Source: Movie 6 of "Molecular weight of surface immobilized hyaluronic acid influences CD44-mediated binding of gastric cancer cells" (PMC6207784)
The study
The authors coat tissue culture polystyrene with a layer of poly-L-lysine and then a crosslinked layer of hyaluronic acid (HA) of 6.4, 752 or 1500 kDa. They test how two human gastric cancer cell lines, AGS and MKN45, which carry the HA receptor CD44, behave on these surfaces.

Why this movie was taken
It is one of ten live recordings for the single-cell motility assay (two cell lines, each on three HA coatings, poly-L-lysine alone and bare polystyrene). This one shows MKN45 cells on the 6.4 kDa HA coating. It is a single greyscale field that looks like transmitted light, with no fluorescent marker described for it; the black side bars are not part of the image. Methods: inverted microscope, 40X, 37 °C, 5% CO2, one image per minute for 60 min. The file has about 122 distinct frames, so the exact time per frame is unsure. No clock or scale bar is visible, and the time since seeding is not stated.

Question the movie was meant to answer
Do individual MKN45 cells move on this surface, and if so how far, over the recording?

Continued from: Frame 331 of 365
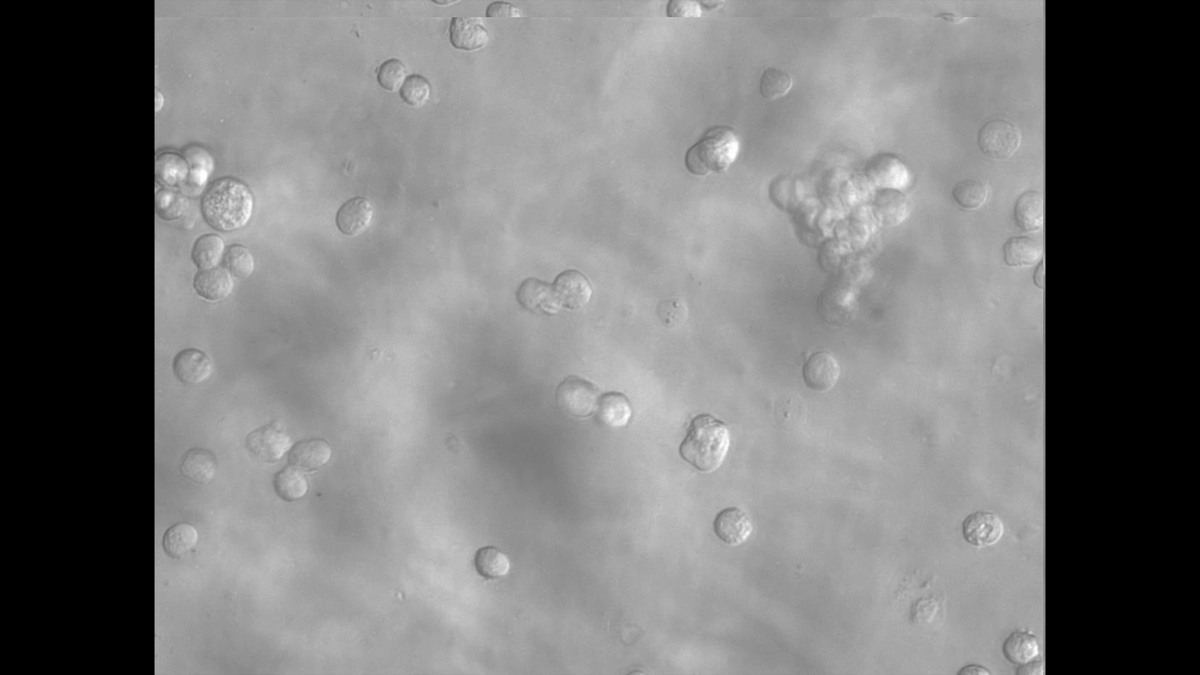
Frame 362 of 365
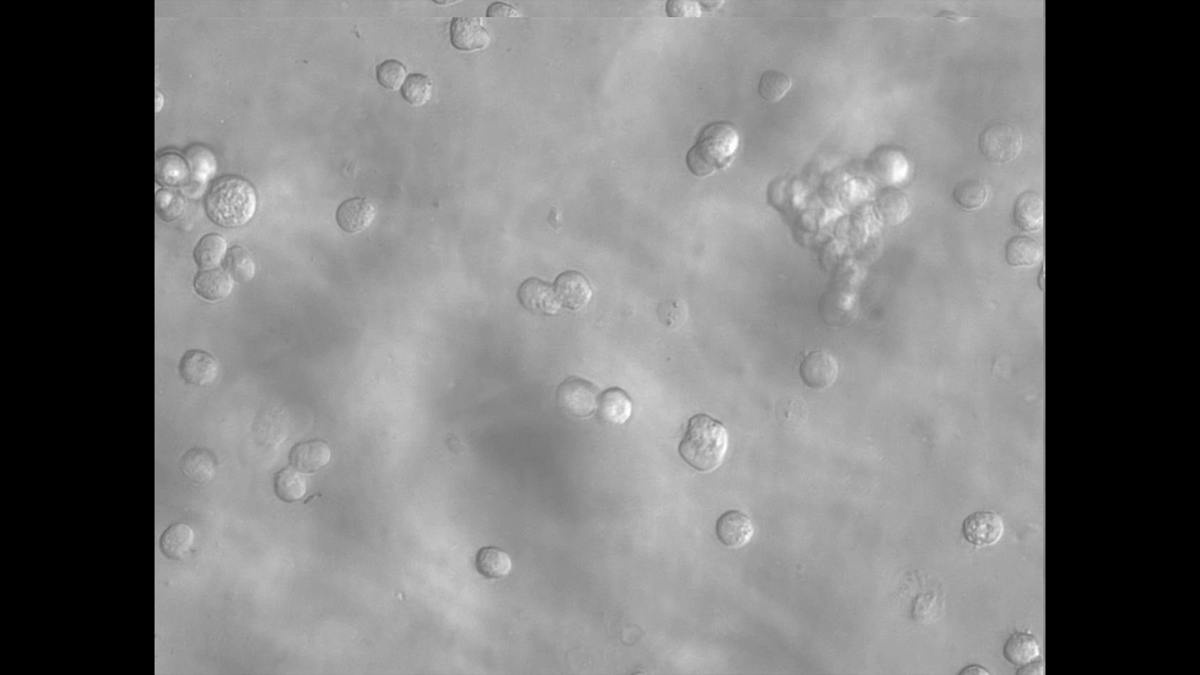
The triplet's granular end cell has most likely lysed. Between frames 331 and 337 it turns into a pale, smoother body, by frame 343 wide, smooth blisters have ballooned from it, and by frame 349 it is a faint, enlarged ghost beside two intact partners. Contrast in transmitted light depends on dense cytoplasm, so losing it within about two images and in place fits a ruptured membrane leaking its contents, whereas detachment would carry the cell away or out of focus. Marked swelling is more typical of necroptosis or osmotic damage than of pyroptosis, in which swelling is minimal (PMC5752838), but secondary necrosis is also possible. The ghost resembles the pale discs seen before, supporting their reading as dead cells.

The formerly ragged single remains parked, and other singles shift only slightly without spreading. A small fragment crosses several cell diameters between frames 349 and 355, then nearly stops, showing that passive transport can produce the same move-and-stall pattern as that single's earlier journey, toward the same side of the field though at a steeper angle. The doublet beside the clump keeps pivoting while attached. As the recording ends, no MKN45 cell has shown clear crawling on this HA.

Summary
MKN45 cells on short HA behave as weakly held, rounded cells that mostly keep their places and their neighbours. The file holds 61 distinct images, each shown for six frames, which matches one per minute for 60 minutes. Cells are still arriving early on, mostly by frame 25 (about 4 min), with a few later. Actomyosin probably drives the blebs, lobes and ruffles at their surfaces, but no single spreads or keeps a front and rear. Most singles hold position, so weak adhesion, perhaps through CD44 or integrins, suffices to retain them. One ragged cell loses its tail, travels in bursts at up to about one diameter per minute from about frame 67 to 187 (11–31 min), then parks and becomes smoother by about frame 253. Pairs pivot without separating. One large body opens into a doublet by frame 73, then closes into one lobed body by frame 169. The clump rearranges without dispersing: contact with its lowest cell opens around frame 61 and re-forms by frame 121, so its adhesion is loose. One triplet cell becomes coarsely ragged from about frame 199 (33 min), swells, and probably lyses between frames 331 and 349 (55–58 min).

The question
The movie answers partly. Most resident MKN45 singles shift less than about one diameter; compare frames 145, 224, 283 and 362. One cell ends roughly seven to eight diameters from its start, mainly between frames 67 and 187, and stays put from frame 224 to 362. Whether it crawled is unresolved, but passive transport is favoured: it was round without a lasting front, and a drifting cell, two pale discs and a late fragment all moved toward the same side of the field and then stopped. Its late slip back and sharp turn argue against a steady current as the only cause. No scale bar allows a distance in micrometres. Sampled frames of MKN45 on poly-L-lysine, bare polystyrene and 752 kDa HA also show mostly rounded cells, so the lack of spreading is not special to this coating; what the coating contributes to movement needs the same tracking on every surface.

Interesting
First, the travelling cell was rough while moving and smoother after it had parked, though it stopped before it smoothed, and it shared its heading with unattached objects. Rolling on transient tethers is likelier than bleb-driven amoeboid movement. Confidence is low. Labelled actin, beads to report flow, blebbistatin and CD44-blocking antibody would separate these.

Second, the compact doublet begins as one outline, shows a clear waist from about frame 73 to 145, and loses it again by frame 169. A partner rolling out and then compacting against its neighbour, or a division furrow that regresses, are the main readings; overlap in depth or fusion are possible. I am fairly sure of the shape changes, unsure of the cause. Membrane and nuclear labels with E-cadherin blocking would test it.

Third, the triplet's end cell goes ragged, shrinks, swells, blisters and fades while its two neighbours stay intact. This suggests lytic death, perhaps secondary necrosis, necroptosis or damage from handling; pyroptosis usually involves little swelling (PMC5752838). Lysis is likely, its route unknown. Propidium iodide, annexin V and caspase or RIPK1 inhibitors would help, with death rates compared across coatings.

